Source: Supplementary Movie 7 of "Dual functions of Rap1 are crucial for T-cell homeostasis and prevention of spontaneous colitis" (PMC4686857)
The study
The authors study the small GTPase Rap1 in mouse T cells, using mice lacking Rap1a and Rap1b only in T cells and a pro-B cell line with Rap1 knocked down. They test what Rap1 does when lymphocytes interact with vessel-wall molecules under flow and when they home to tissues.

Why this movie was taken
It is the control of a pair; the partner movie shows Rap1-deficient cells. The cells are Rap1 f/f (floxed, Rap1 present) effector/memory CD4+ T cells (TEM), made by culturing naive T cells under TH17-polarizing conditions. They are perfused through a flow chamber over a surface coated with purified MadCAM-1, the gut-vessel ligand of integrin α4β7. The methods give 2 dyne per square cm, 37 °C, and phase contrast with a 10x objective. Single grey panel, no fluorescent marker. Whether the chemokine CXCL10 was present is not stated for this movie. The methods give 3.3-ms recording intervals, but the movie's own frame interval is not stated; no clock or scale bar is visible.

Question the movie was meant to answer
How do control TEM cells behave on MadCAM-1 under shear flow: do they pass by, roll or stop, how often and how fast?

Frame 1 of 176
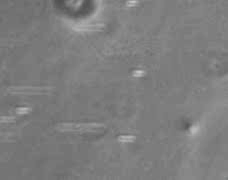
Effector/memory CD4+ T cells are being carried by shear flow over MadCAM-1, the ligand that α4β7 integrin binds on gut vessel walls. α4β7 is unusual in supporting both steps of capture. In other work, its low-affinity state forms short-lived bonds that let a cell tether and roll, while activation to high affinity, to which Rap1-GTP can contribute through effectors such as talin, stops the cell. With no endothelium here, braking must come mainly from integrin–MadCAM-1 bonds, and these Rap1-sufficient cells set the baseline for how often they pass, roll or arrest.

The cells already travel at different speeds. Each moves during the exposure, so its streak length reflects its velocity. Several cells leave long, faint streaks and are probably carried freely in the stream. Others, including those at mid-field, leave compact, brighter marks about one-third as long, so they are moving more slowly. Slowing fits bonds forming and breaking at the wall, but unbound cells close to the wall also travel in slower fluid, so one frame cannot establish rolling. No cell is clearly arrested; the compact dark-and-bright spot downfield and the large ring are probably fixed features of the chamber or optics, which later frames can test.

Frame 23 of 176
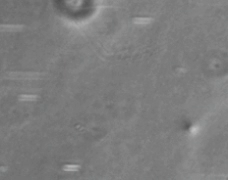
Rap1-sufficient T cells are still passing over MadCAM-1 rather than holding onto it. Every cell present at the start has left the field, and newcomers replace them. The slower class does stay slow. One compact cell enters at mid-height and crosses the whole field on nearly the same line, covering about three of its own diameters per frame, so it neither pauses nor visibly brakes.

Traffic along the lower edge tells the same story. A longer-streaked cell and a compact one enter there almost together, and each keeps its own streak length and pace, so neither is being slowed by α4β7–MadCAM-1 bonds. The compact one travels at nearly the speed of the mid-height cell, as does a fainter, smaller body higher in the field. Such a shared, steady pace fits unbound bodies carried in the slow fluid next to the wall. No firm arrest is seen, so there is no evidence yet of sustained integrin activation. The downfield spot and large ring have not moved, which supports reading them as fixed features rather than flowing cells.

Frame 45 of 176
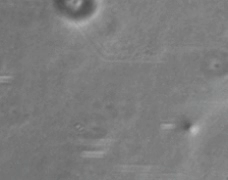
The Rap1-sufficient T cells still do not hold on to MadCAM-1, but a run of compact, slower cells now passes close to the wall. Three enter near one another and cross almost side by side. The one that can be followed longest covers nearly equal distances per frame on a constant line, and its two companions keep a similar pace. Two later cells travel only slightly faster. Such a shared, steady speed favours unbound cells carried in the slow fluid near the wall. Rolling on α4β7–MadCAM-1 bonds would more likely vary between cells and jerk as bonds form and break, though brief tethers between sampled frames could be missed.

The slowest mover is a faint, small, barely streaked body near the lower edge, travelling at about half their speed. It could be a rolling cell, but its size also fits a fragment or small particle very near the wall, and it too leaves without stopping.

None of these cells remains by the end, so near-wall proximity alone has not produced arrest.

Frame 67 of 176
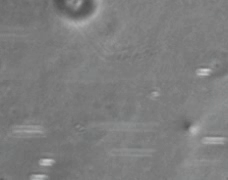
Near-wall traffic of Rap1-sufficient T cells becomes denser here, yet the cells still run over MadCAM-1 without holding it. At least four compact cells cross at the upper, middle and lower levels, covering nearly the same distance per frame. A fifth, at mid-field, is only about a tenth faster. Such agreement suggests that fluid shear near the wall sets their pace. If α4β7 bonds were braking them, each cell should slow and speed up on its own schedule, though tethers shorter than the sampling gap would escape notice.

Another small, rounded, barely streaked body crosses mid-field at about half that speed and keeps its pace over two successive stretches. It could be a smoothly rolling cell, but a smaller unbound body can travel closer to the wall, in slower fluid. Resembling the earlier slow body, it makes a fragment or small particle somewhat more likely for both. No cell arrests, and two more compact ones have entered near the lower edge.

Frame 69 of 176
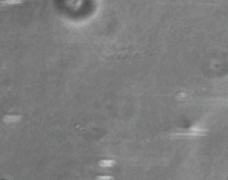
The Rap1-sufficient T cells keep streaming past MadCAM-1, and no tether forms over these two steps. The two compact cells near the lower edge travel almost together, the trailing one about a tenth faster and closing the gap, so neither shows the individual braking expected if α4β7 bonds were catching and releasing.

Every body that can be followed, slow or fast, advances about one and a half times farther in the second step, while the compact cells' streaks barely lengthen. That points to uneven frame spacing rather than cells being released from bonds, so jumps in step size alone should not be read as rolling.

The small rounded body still moves at just under half the compact cells' pace, which fits a smaller body nearer the wall, though smooth slow rolling remains possible. A much faster cell sweeps across and overlaps the fixed downfield spot, but its long streak shows it is passing, not attaching. Newcomers enter upstream as the upper compact cell leaves.

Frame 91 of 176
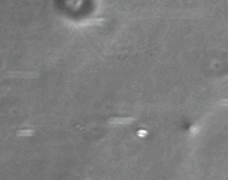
One Rap1-sufficient T cell now gives the best evidence so far of rolling on MadCAM-1. A bright, cell-sized body enters along the lower-middle field and crosses much of it far behind the pace of the others. In frames it shares with a compact cell below it, its advance varies from about a quarter to just over half of that cell's. Because both cells share the same frame timing, that changing ratio cannot come from uneven spacing. Its outline repeatedly sharpens from a slight smear to a crisp ring, so it was nearly still during those exposures, and about midfield it makes three successive steps shorter than its own diameter before moving faster again.

This halting motion fits short-lived α4β7–MadCAM-1 bonds that catch, briefly hold and release under shear, mostly for less than one frame interval, since the cell has moved on by every next frame. In other work, bonds of this pair are force-regulated and give stop-and-go rolling (PMC10670920). The cell does not arrest, so sustained adhesion is still not shown. Its neighbours, including a pair travelling close together near the ring, pass on as compact or long streaks, so engagement remains the exception.

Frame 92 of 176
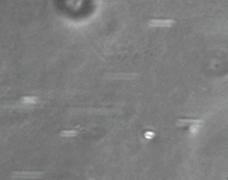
The engaged Rap1-sufficient T cell is now rolling very slowly on MadCAM-1, and this step strengthens the case for α4β7 bonds. It advances less than its own diameter, while a compact cell upstream, on nearly the same line, covers about six times that distance and a longer-streaked cell passing above it about ten times. Unbound cells close to the wall have not travelled this slowly, so slower fluid alone is a poor explanation.

The cell stays on its line within the small up-and-down scatter seen in its earlier steps, and the compact cell upstream shifts by a similar amount in the same step. Nothing therefore shows it swinging around an off-centre tether. Its outline is compact and barely smeared, as expected for little movement during the exposure.

It is still creeping, so α4β7 is braking it without yet giving firm arrest. Every other trackable cell passes without similar braking.

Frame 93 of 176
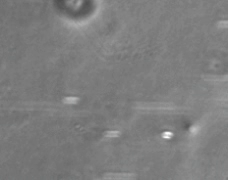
The rolling Rap1-sufficient T cell has partly broken free, completing a clear slow-then-fast cycle on MadCAM-1. It advances nearly two of its own diameters, against less than one in the previous step, and its outline is slightly smeared again. Uneven frame spacing cannot explain this, because its speed relative to the compact cell upstream on nearly the same line rises from about one-sixth to two-fifths.

The likely cause is loss of one or more load-bearing α4β7 bonds, with few replacements to hold the cell against shear. It still lags well behind the two compact cells, which agree to within about 5%, so brief bonds are probably still braking it.

The bonds therefore support unstable rolling rather than progressive stabilization toward arrest. The cell that overlapped the fixed downfield spot has gone, and no other cell visibly engages.

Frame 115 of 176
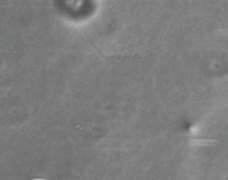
The T cell that had been rolling on MadCAM-1 brakes once more and then runs out of the field, so its engagement does not mature into arrest. Against the upper compact cell, its pace is about two-fifths in the first step, about one-fifth in the next and nearly three-fifths in the one after; it has left by the following frame. This second slow-then-fast cycle fits α4β7 bonds that keep forming but fail before enough of them share the load.

No later cell repeats this halting motion. Two compact, bright cells cross, one at mid-height and one higher up, each with a short streak of nearly constant length and a steady pace of three to four diameters per frame. The first passes just upstream of the fixed downfield spot without slowing. Both probably travel unbound near the wall.

Most near-wall cells in this control pass by. By the end only fast streaks and one bright cell at the lower edge remain.

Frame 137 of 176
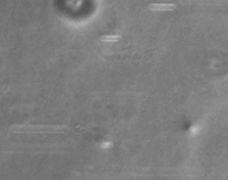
A second Rap1-sufficient T cell rolls on MadCAM-1 and then lets go. It enters below mid-field creeping by about half its own diameter per frame, only about one-ninth to one-fifth of what a larger, slanted compact body, perhaps a cell pair, covers in the same frames. It then moves in uneven steps, from under one diameter to about two, a wider range than uneven frame timing gives, and twice its outline sharpens to a crisp ring, so it was nearly still during those exposures. Unbound cells have not travelled this slowly or this irregularly, so repeated, brief α4β7–MadCAM-1 bonds are the likely brake.

In the last two steps it reaches roughly half the pace of a compact cell crossing the upper field, close to that of the slowest unbound cells. At the same time its outline blurs without lengthening much, as if it were leaving the focal plane. Both changes fit the last bonds failing and the cell beginning to lift away, although the blur alone could also come from tumbling.

The other cells pass as longer streaks and none arrests, so engagement in this control is occasional and transient.

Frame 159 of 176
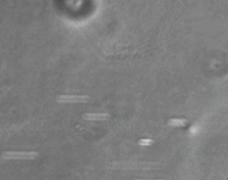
The second roller is now free of effective braking. It runs on along its line at an even three diameters or so per frame, a constant fraction (a little over half) of the pace of the compact cell above while both are in view, and then leaves. This matches the slowest unbound near-wall cells, and its outline stays blurred, which fits a cell that has lost its α4β7–MadCAM-1 bonds and moved slightly out of focus. It does not recapture.

Rap1-sufficient T cells keep arriving near the wall, yet none engages. One compact cell runs along the upper field in even advances with an almost unchanged streak, more slowly than longer-streaked cells at mid-field, as expected for slower fluid nearer the wall. Two more compact cells, one at mid-height and one low in the field, cross at a similar, slow and steady pace without visible braking, and the cell now beside the fixed downfield spot is smeared, so it is moving rather than stuck. Contact with MadCAM-1, if it occurs here, does not become arrest.

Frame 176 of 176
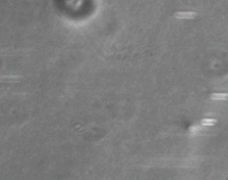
The Rap1-sufficient T cells finish as they began, with most running past MadCAM-1 without engaging. The last candidate for braking is a compact cell that enters at mid-field and passes just above the fixed downfield spot. It keeps an almost unchanged, short streak and an even pace. In its final step it covers about 70% of the distance of a neighbour just above it and 60% of that of a cell near the upper edge. Its shorter streak fits this lower speed, and without any halting, slower fluid near the wall explains its pace better than α4β7 drag. A group at mid-field also crosses without pausing.

Over the whole movie, two cells rolled for a stretch, both released, and none arrested. Most of the others probably spent too little time in contact, or had too few α4β7 molecules in a binding-ready state, to build a load-bearing cluster of bonds. In other work, GDP-bound Rap1 in resting effector/memory T cells keeps α4β7 in a low-affinity state and limits rolling, while Rap1-GTP pushes it toward high affinity (PMC7413538). Sparse rolling is therefore compatible with intact, mostly inactive Rap1, although nothing here reports its nucleotide state.

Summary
These Rap1-sufficient T cells are carried by shear over MadCAM-1, where capture depends on α4β7 bonds forming faster than flow breaks them. In other work, inactive α4β7 supports rolling and activated α4β7 supports arrest (PMC7288534). Rap1-GTP promotes the high-affinity state, while Rap1-GDP holds α4β7 in a low-affinity state and limits rolling (PMC7413538). No clock is visible, so times are frame numbers.

From frame 1 to about 77, cells pass as long streaks or as compact, slower bodies that keep steady, similar speeds, as expected in slow fluid near the wall. From frame 78 to 96, one cell rolls across the whole field. Its steps vary from about half a diameter to more than two, and it leaves still moving. From frame 128, a second cell creeps and jerks, then reaches the pace of the slowest unbound cells around frames 135–137, blurs and runs out by frame 142. From then to frame 176, cells pass without clear engagement. No flowing cell arrests.

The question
Most control cells pass by, two roll for a stretch (frames 78–96 and about 128–135), and none stops firmly. About forty cell tracks were slow enough to follow for at least four frames, so rolling was rare, roughly one in twenty of these. The faster streaks were not counted, and holds shorter than a frame could be missed.

Speed is best given relatively. The slowest unbound cells advance about three diameters per frame. The first roller averages a little over one diameter per frame and falls to about one-sixth of a neighbour's pace. The second starts at about half a diameter per frame. The frame intervals are uneven, some about two-thirds of the usual length, so only neighbours in the same frames are safe references. If cells are about 8 µm across, three diameters per frame at 2 dyn per square cm would suit an interval of tens of milliseconds better than 3.3 ms, but that is an estimate.

The Rap1-deficient partner movie, with a similar number of frames, shows more engagement. At least five cell-sized bodies roll slowly, and some stay almost still for more than a dozen frames before moving on. One pair of movies is not a frequency measurement, but the direction agrees with reported stronger α4β7–MadCAM-1 rolling of Rap1-deficient cells (PMC7413538). The control's sparse rolling therefore need not mean that Rap1 is failing; intact, mostly inactive Rap1 may be restraining engagement. An α4β7- or MadCAM-1-blocking control is still needed.

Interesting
First, the first roller repeatedly shows a crisp ring, nearly still during an exposure, yet has moved on by every next frame. Its holds are probably shorter than one frame, perhaps with only a few bonds at a time. I am fairly confident of the brief holds, less so of the bond number. Faster imaging at graded MadCAM-1 densities would measure hold times.

Second, the second roller blurs just as it reaches the slowest unbound cells' pace. It may be lifting off the wall as its last bonds fail. The change of pace is clear; the lift is a guess, because tumbling could also blur it. Side-view or focus-stepped imaging would test it.

Third, small, faint bodies cross at about half the compact cells' pace (around frames 24–35 and 57–71). The later one keeps almost exactly the same step, unlike the rollers. They are probably fragments or particles very near the wall. Viability and membrane dyes, α4β7 blockade and an uncoated surface would distinguish these.

